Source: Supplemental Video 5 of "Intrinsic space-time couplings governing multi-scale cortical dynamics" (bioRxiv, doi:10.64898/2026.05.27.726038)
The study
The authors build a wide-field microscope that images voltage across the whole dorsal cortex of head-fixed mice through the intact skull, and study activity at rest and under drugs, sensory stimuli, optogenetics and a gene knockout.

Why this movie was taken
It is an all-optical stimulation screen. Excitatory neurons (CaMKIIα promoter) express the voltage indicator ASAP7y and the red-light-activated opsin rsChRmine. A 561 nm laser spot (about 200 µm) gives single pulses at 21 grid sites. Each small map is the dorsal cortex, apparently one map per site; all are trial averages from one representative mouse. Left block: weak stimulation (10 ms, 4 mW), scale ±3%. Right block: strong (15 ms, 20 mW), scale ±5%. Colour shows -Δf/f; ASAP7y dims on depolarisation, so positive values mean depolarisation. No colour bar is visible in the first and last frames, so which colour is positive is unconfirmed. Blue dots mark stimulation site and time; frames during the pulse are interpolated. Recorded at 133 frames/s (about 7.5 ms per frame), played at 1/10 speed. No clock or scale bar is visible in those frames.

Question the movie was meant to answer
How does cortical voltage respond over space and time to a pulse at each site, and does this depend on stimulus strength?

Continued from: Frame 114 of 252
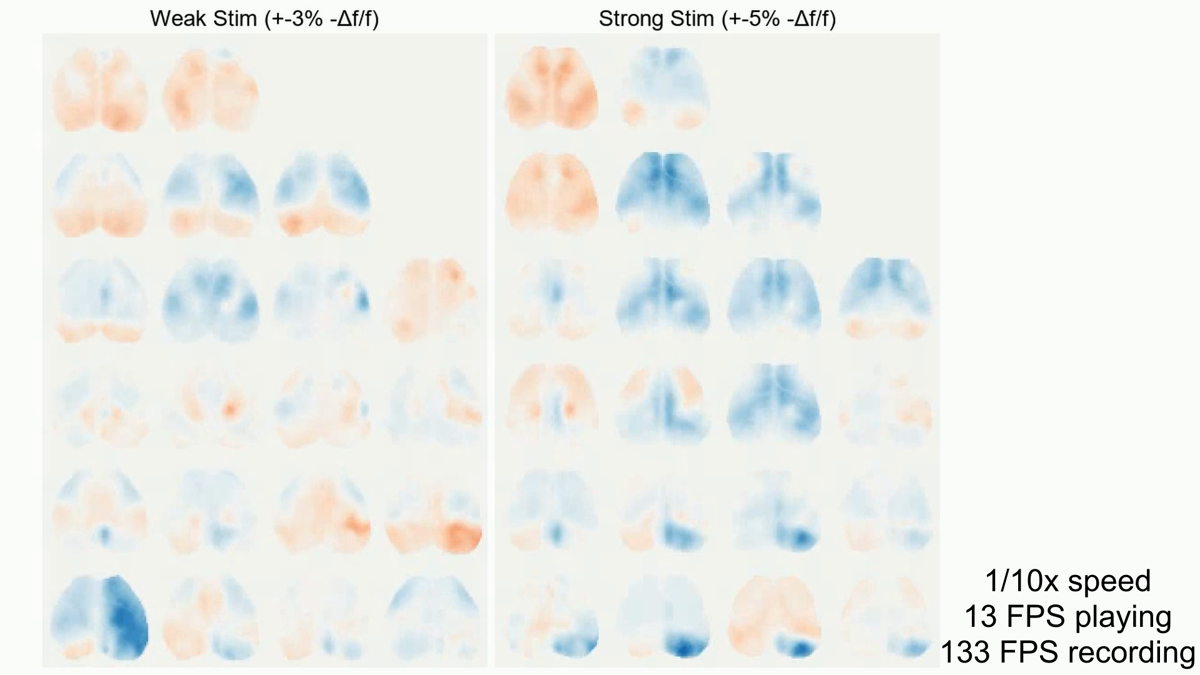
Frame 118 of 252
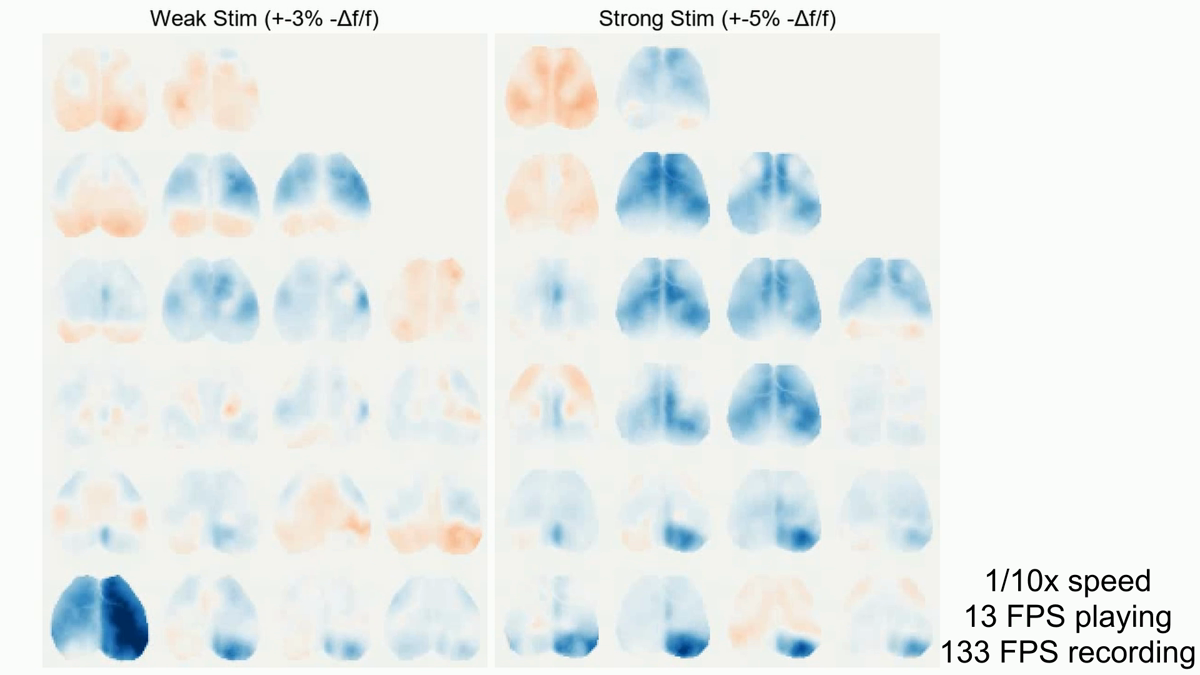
The cortex is sinking deeper into its undershoot, with depolarisation fading almost everywhere it remained. Only about two new recorded frames separate these views (roughly 15 ms), too fast for blood flow to be the main cause, though pale vessel lines in the most negative maps suggest some optical contamination. After strong frontal-central and somatosensory pulses, negativity fills both hemispheres, fitting shared inhibition and withdrawal of thalamic and recurrent drive.

Visual cortex stays local: strong pulses deepen the lit-side trough, and weak medial visual pulses now reveal a similar one. Local interneurons probably respond even to modest excitation there. In contrast, several weak central and anterolateral sites keep a small near-baseline or depolarised spot inside surrounding negativity, perhaps because residual opsin current or recurrent activity opposes inhibition.

The weak posterior-medial map passes the negative scale limit across much of the lit hemisphere. Strong drive there remains far more confined, which makes an outlier trial or artefact more likely than evoked inhibition alone.

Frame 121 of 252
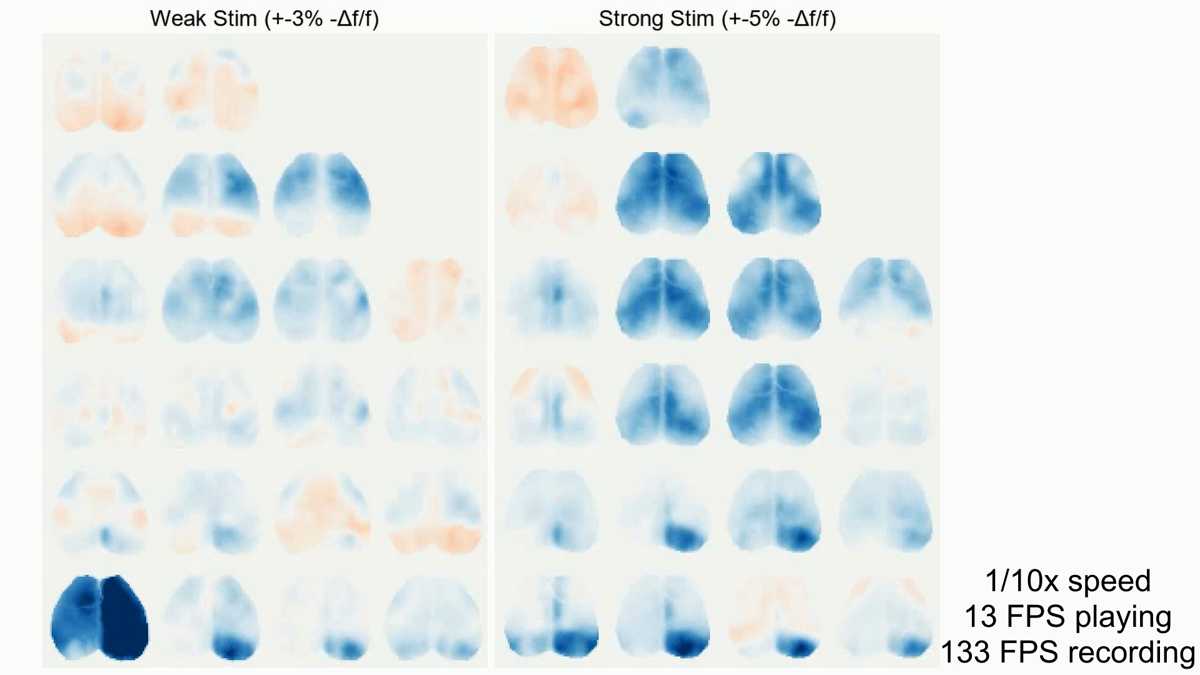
The undershoot is still deepening and has not begun to recover, so the circuits that hold excitatory neurons below baseline probably outlast the excitation that recruited them. After strong frontal-central and somatosensory pulses, negativity strengthens in both hemispheres over at most about 20 ms, fitting slow inhibition, potassium currents and reduced recurrent or thalamic drive.

Residual excitation is also giving way: the small focus after a weak central pulse shrinks, and one strong medial frontal map falls almost to baseline. A small negative patch emerges behind a still-depolarised lateral posterior focus, so reversal can be staggered even within one region.

Strong posterior-medial drive now gives a bilateral visual trough, correcting the earlier reading that it stayed mostly local; callosal or shared thalamic pathways could link the two sides. Weak drive there saturates almost the whole lit hemisphere and a frontal patch opposite. An effect this extreme, cut sharply at the midline, still favours an outlier or artefact.

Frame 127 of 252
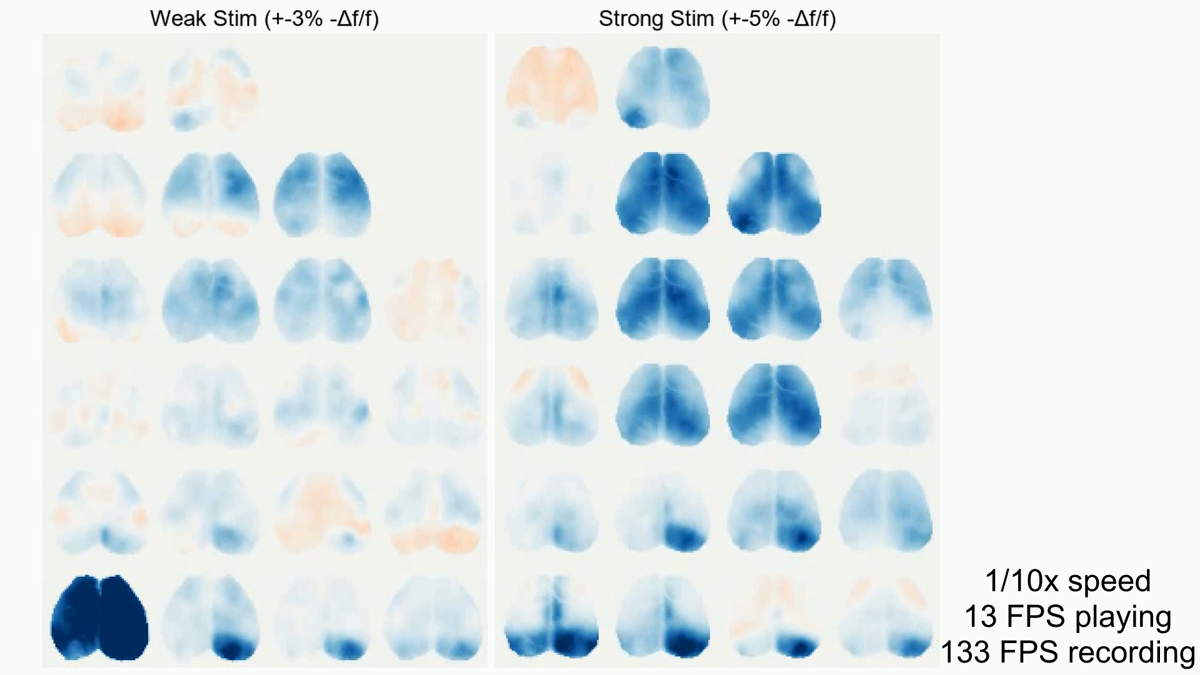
The undershoot nears its floor in the most widely recruited cortex, but inhibition or loss of excitatory drive still spreads elsewhere over about 25 ms. After strong frontal-central and somatosensory pulses, both hemispheres keep deepening, more slowly at most sites, fitting slow potassium currents, GABA-B inhibition or continued thalamic silence.

Residual excitation keeps yielding: the focus left by a weak central pulse fades away, a strong medial frontal map crosses slightly below baseline, and weak medial visual drive extends its trough into the opposite visual cortex, again suggesting callosal or shared thalamic coupling.

A separate negative focus grows in posterior-lateral cortex opposite the lit side after several frontal pulses, both weak and strong. It lies at or just behind the place where a depolarised focus stood a few tens of milliseconds before, so excitation came first there and suppression followed. That sequence fits a visual response to laser light at the lit-side eye at least as well as long-range inhibition; in other work, long-wavelength optogenetic light does reach and excite the mouse retina (PMC4686123).

The weak posterior-medial outlier now saturates nearly both hemispheres, so its sharp midline boundary was temporary; its size still favours an artefact.

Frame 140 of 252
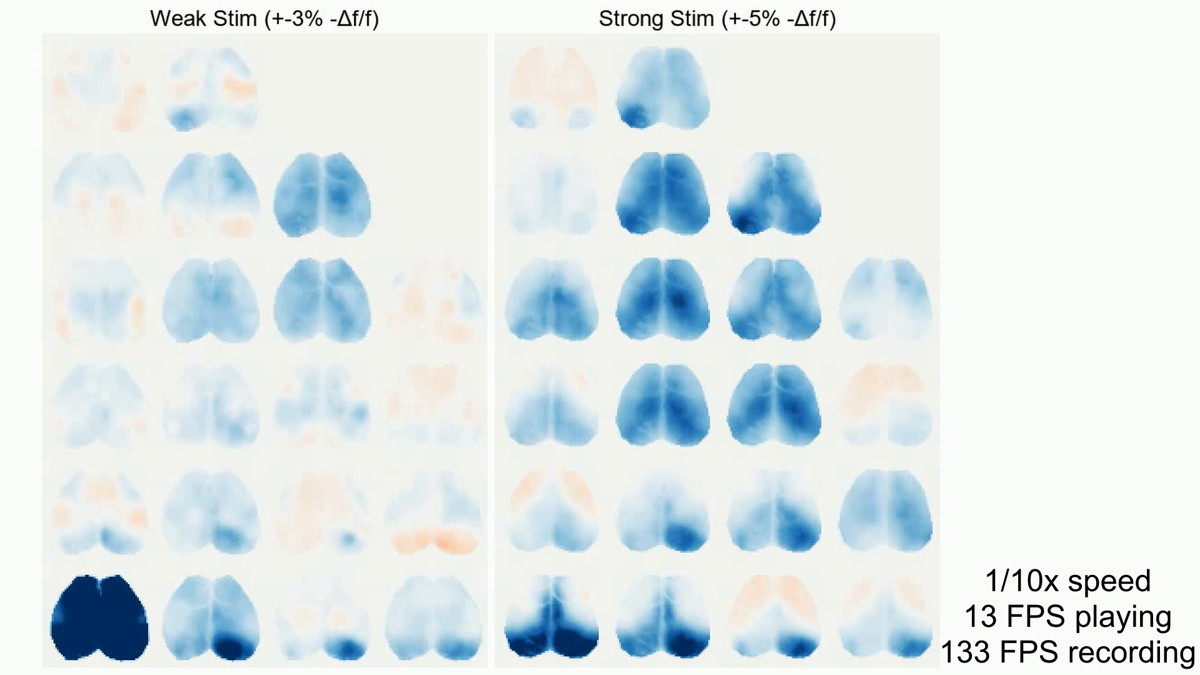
The widely recruited cortex reaches its floor and begins a slow, uneven recovery, all within about 50 ms, as slow potassium currents and GABA-B inhibition probably decay and thalamic and recurrent drive return. After strong frontal-central and somatosensory pulses, frontal and lateral areas lighten first but remain well below baseline. Recovery exposes a more local component: one strong central pulse leaves a lit-side focus that deepens and then eases only slightly while surrounding cortex recovers. Local interneurons or afterhyperpolarisation in the most strongly driven cells could hold it down.

Visual cortex lags behind. Strong posterior-medial drive deepens its bilateral trough, and focal lit-side troughs persist elsewhere. Several strong lateral and posterior maps meanwhile develop weak bilateral frontal depolarisation, perhaps early rebound or ongoing activity.

The pale spot in one weak anterolateral map fills with negativity, so residual excitation there has yielded. The posterior-lateral focus opposite the lit side persists, leaving long-range inhibition and eye illumination unresolved. The weak posterior-medial outlier now saturates almost everywhere, further favouring an artefact.

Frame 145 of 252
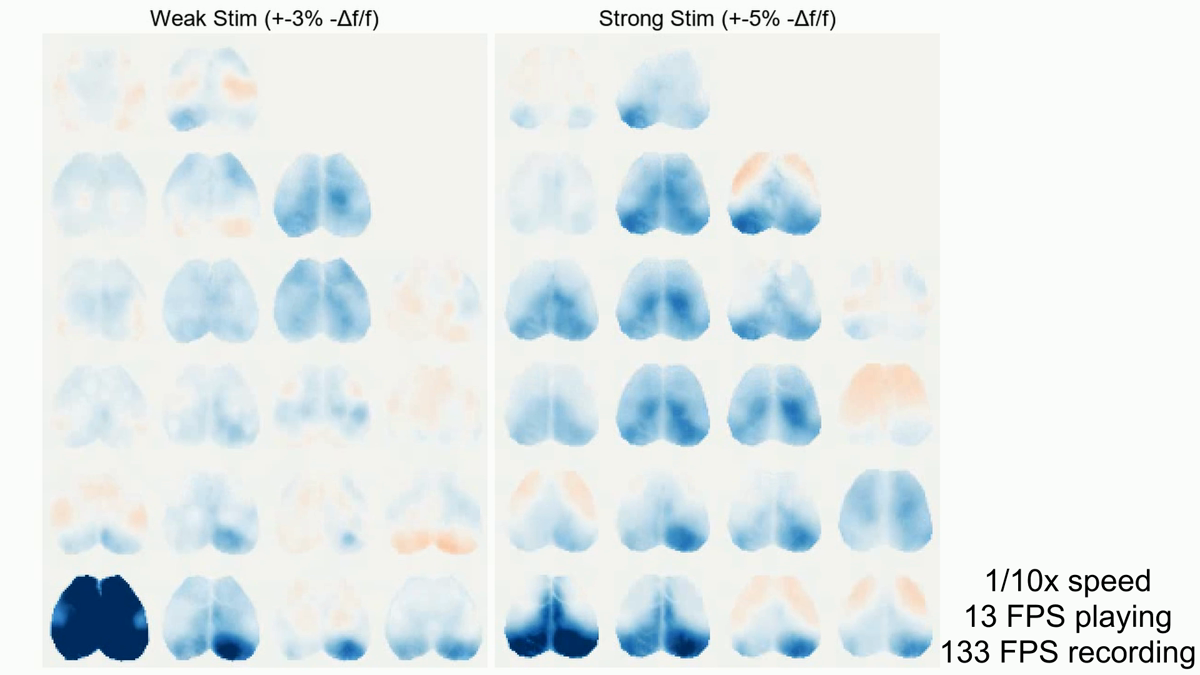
The widely recruited cortex now recovers faster, as excitatory drive probably returns to frontal neurons before inhibition has ended behind them. About three new recorded frames (roughly 20 ms) separate these views. After one strong anterolateral pulse, frontolateral cortex swings from negative to depolarised, first opposite the lit side and then on both sides, while posterior cortex stays negative. That crossing is stronger evidence for rebound than the weak frontal depolarisation noted before. In other work, thalamic rebound bursts end similar silences and could reach both hemispheres, though a movement-related state change is possible. Two neighbouring lateral sites also approach baseline.

After strong central somatosensory pulses, the fading trough leaves mirror negative foci, deeper on the lit side. Local and callosally recruited inhibition, or afterhyperpolarisation, probably persists there. Visual troughs barely change.

Lateral patches in the weak posterior-medial outlier leave saturation on both sides; this mirror recovery makes a purely optical artefact less certain.

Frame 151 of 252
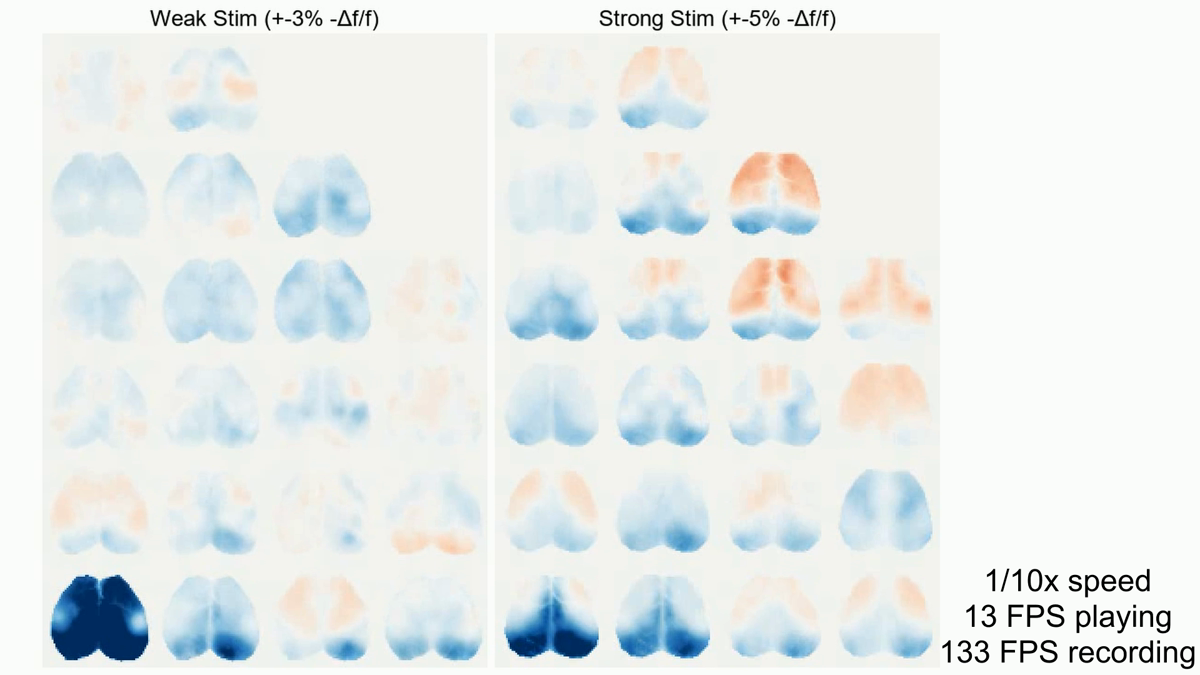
Frontal excitatory circuits now rebound at several strongly driven sites, probably as returning thalamic bursts and recurrent excitation meet neurons recovering from inhibition. Over about three new recorded frames (roughly 20 ms), depolarisation in the anterolateral map strengthens and spreads backward in both hemispheres. The site behind it crosses baseline next, strongest in medial frontal cortex, followed by sites closer to the midline. Medial frontal areas were among the first to go negative in many of these maps, so a shared frontal-thalamic loop could time both phases; movement-related arousal remains possible. Visual cortex stays negative, leaving a steep front-to-back divide.

The mirror somatosensory foci, which seemed persistent, now fade quickly, with the lit-side focus outlasting its partner, fitting stronger local inhibition or afterhyperpolarisation there.

Weak maps show only mild frontal depolarisation despite their more sensitive scale, so rebound depends on stimulus strength as well as site. In the weak outlier, mirror lateral patches approach baseline, further weakening a purely optical explanation.

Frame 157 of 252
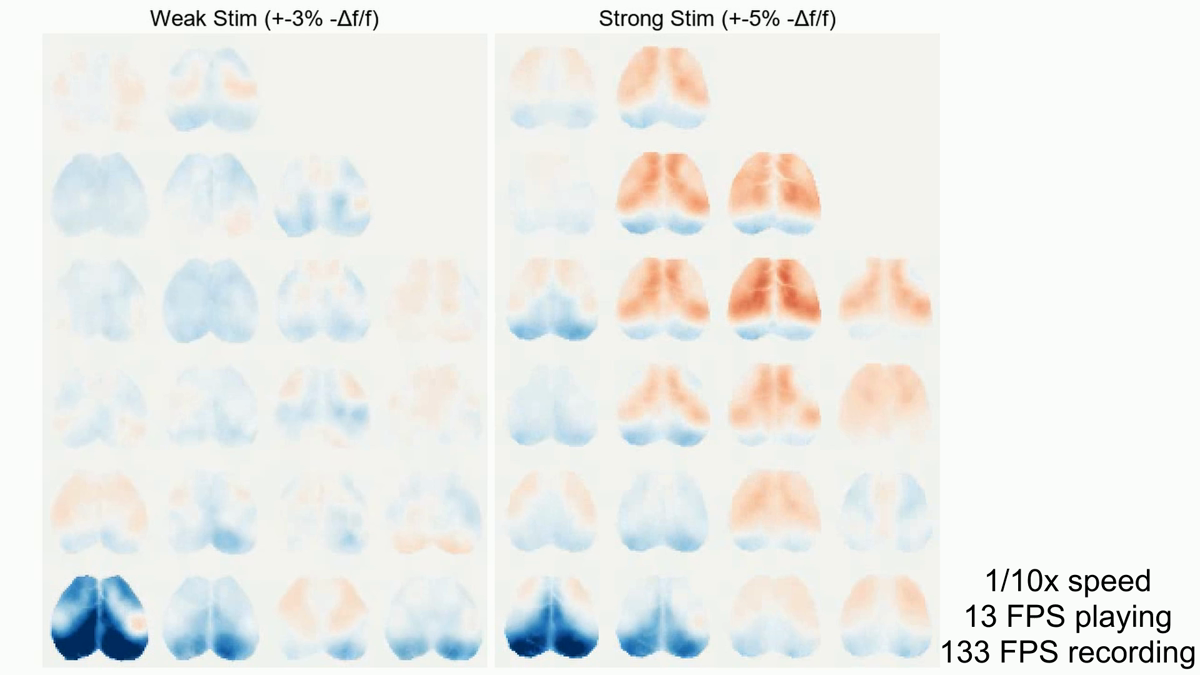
The rebound becomes a broad, shared wave as returning thalamic bursts and recurrent excitation probably re-engage frontal, then central cortex in both hemispheres. Over about three new recorded frames (roughly 20 ms), sites nearer the midline catch up with the anterolateral ones. In the first anterolateral map, the far frontal depolarisation eases while central cortex joins in, so the wave is moving backward. Its similar shape across sites fits a common frontal-thalamic loop, with the site mainly setting the timing. Visual cortex stays negative but lightens.

After one strong central somatosensory pulse, the last negative foci have given way to mirror lateral depolarisation, so their local inhibition was temporary. Weak anterolateral drive now brings medial frontal cortex just above baseline, so weak rebound may be delayed as well as smaller.

The weak outlier recovers quickly in the same front-first order. One lateral patch turns depolarised while posterior cortex stays saturated, making a genuine cortical state change more plausible than a purely optical artefact.

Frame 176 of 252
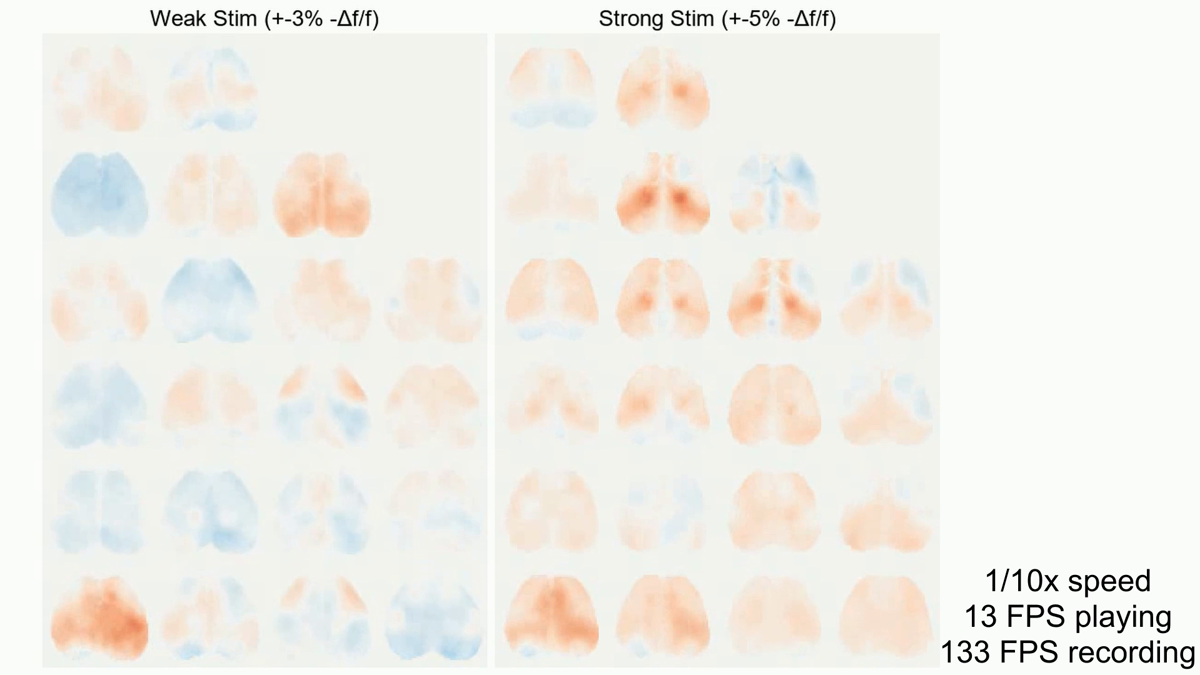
The rebound wave reaches posterior cortex and begins to burn out at the front, probably as renewed firing recruits inhibition and adaptation again. Over about 75 ms, strong frontal-central maps peak and then fade to mirror foci in central cortex. The first anterolateral site to rebound also leads the next reversal: its frontal and midline cortex turns negative while posterior depolarisation lingers. Neighbouring lateral sites follow weakly and mostly on one side, fitting a damped thalamocortical cycle, though ongoing activity could contribute.

Most visual troughs fill after strong drive, so their lag was delayed recovery rather than lasting local suppression.

One weak anterolateral map now depolarises broadly as its strong counterpart reverses, supporting delayed weak rebound. Other weak sites stay negative or change little.

The weak outlier and the strong map at the same posterior-medial site swing from deep negativity to broad depolarisation together, front before back. That shared sequence makes the earlier artefact reading unlikely, although a few extreme trials could still inflate the weak amplitude.

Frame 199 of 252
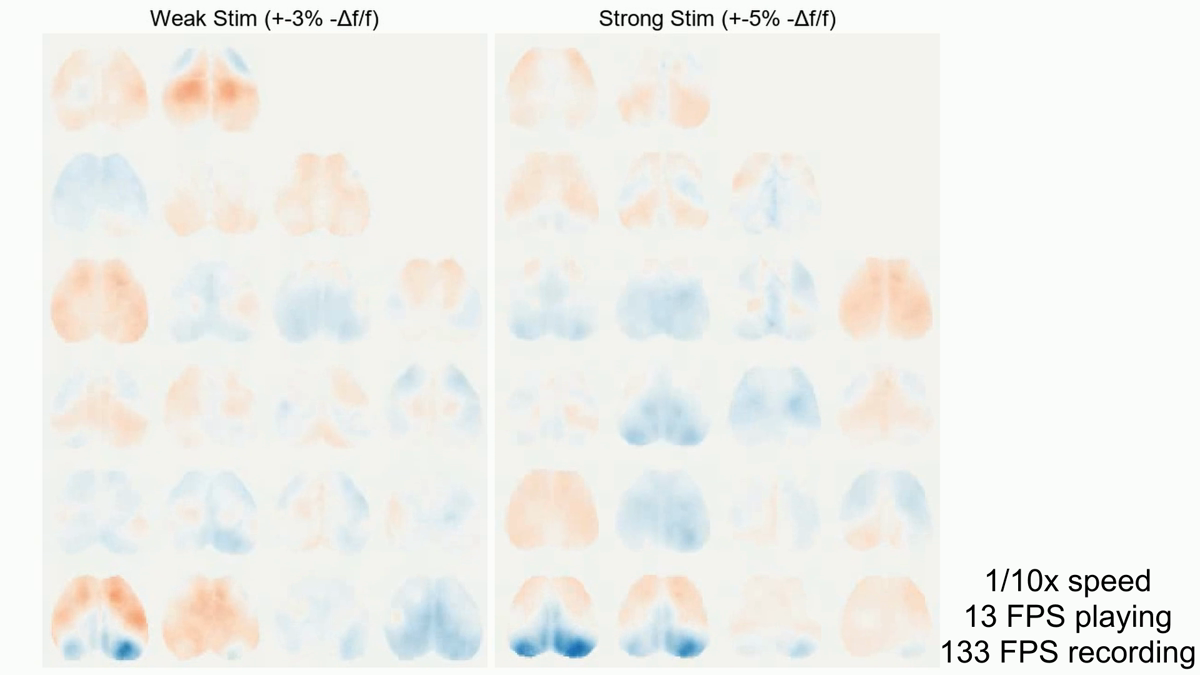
The rebound is breaking into a damped, area-specific oscillation as renewed firing probably recruits another round of inhibition and adaptation. Over about 100 ms, several strong central maps lose their mirror foci and turn bilaterally negative; one reverses frontally first and another deepest in posterior cortex, so the shared front-to-back sequence no longer holds. The first anterolateral map to reverse deepens, then eases toward baseline with faint frontal depolarisation, suggesting a smaller next cycle.

Visual cortex swings hardest. Late in the interval, both strong posterior-medial maps and the weak outlier plunge into bilateral visual troughs while frontolateral cortex stays depolarised. This comes roughly a quarter-second after the first trough there. In other work, mouse visual and retrosplenial cortex share slow voltage oscillations of about 3–5 Hz, whose thalamic origin is debated (PMC12894671). Recurrence at both strengths further weakens the artefact reading.

One weak frontal map develops the mirror central foci its strong counterpart showed earlier, again fitting delayed weak rebound. Other maps drift variably, probably reflecting ongoing activity.

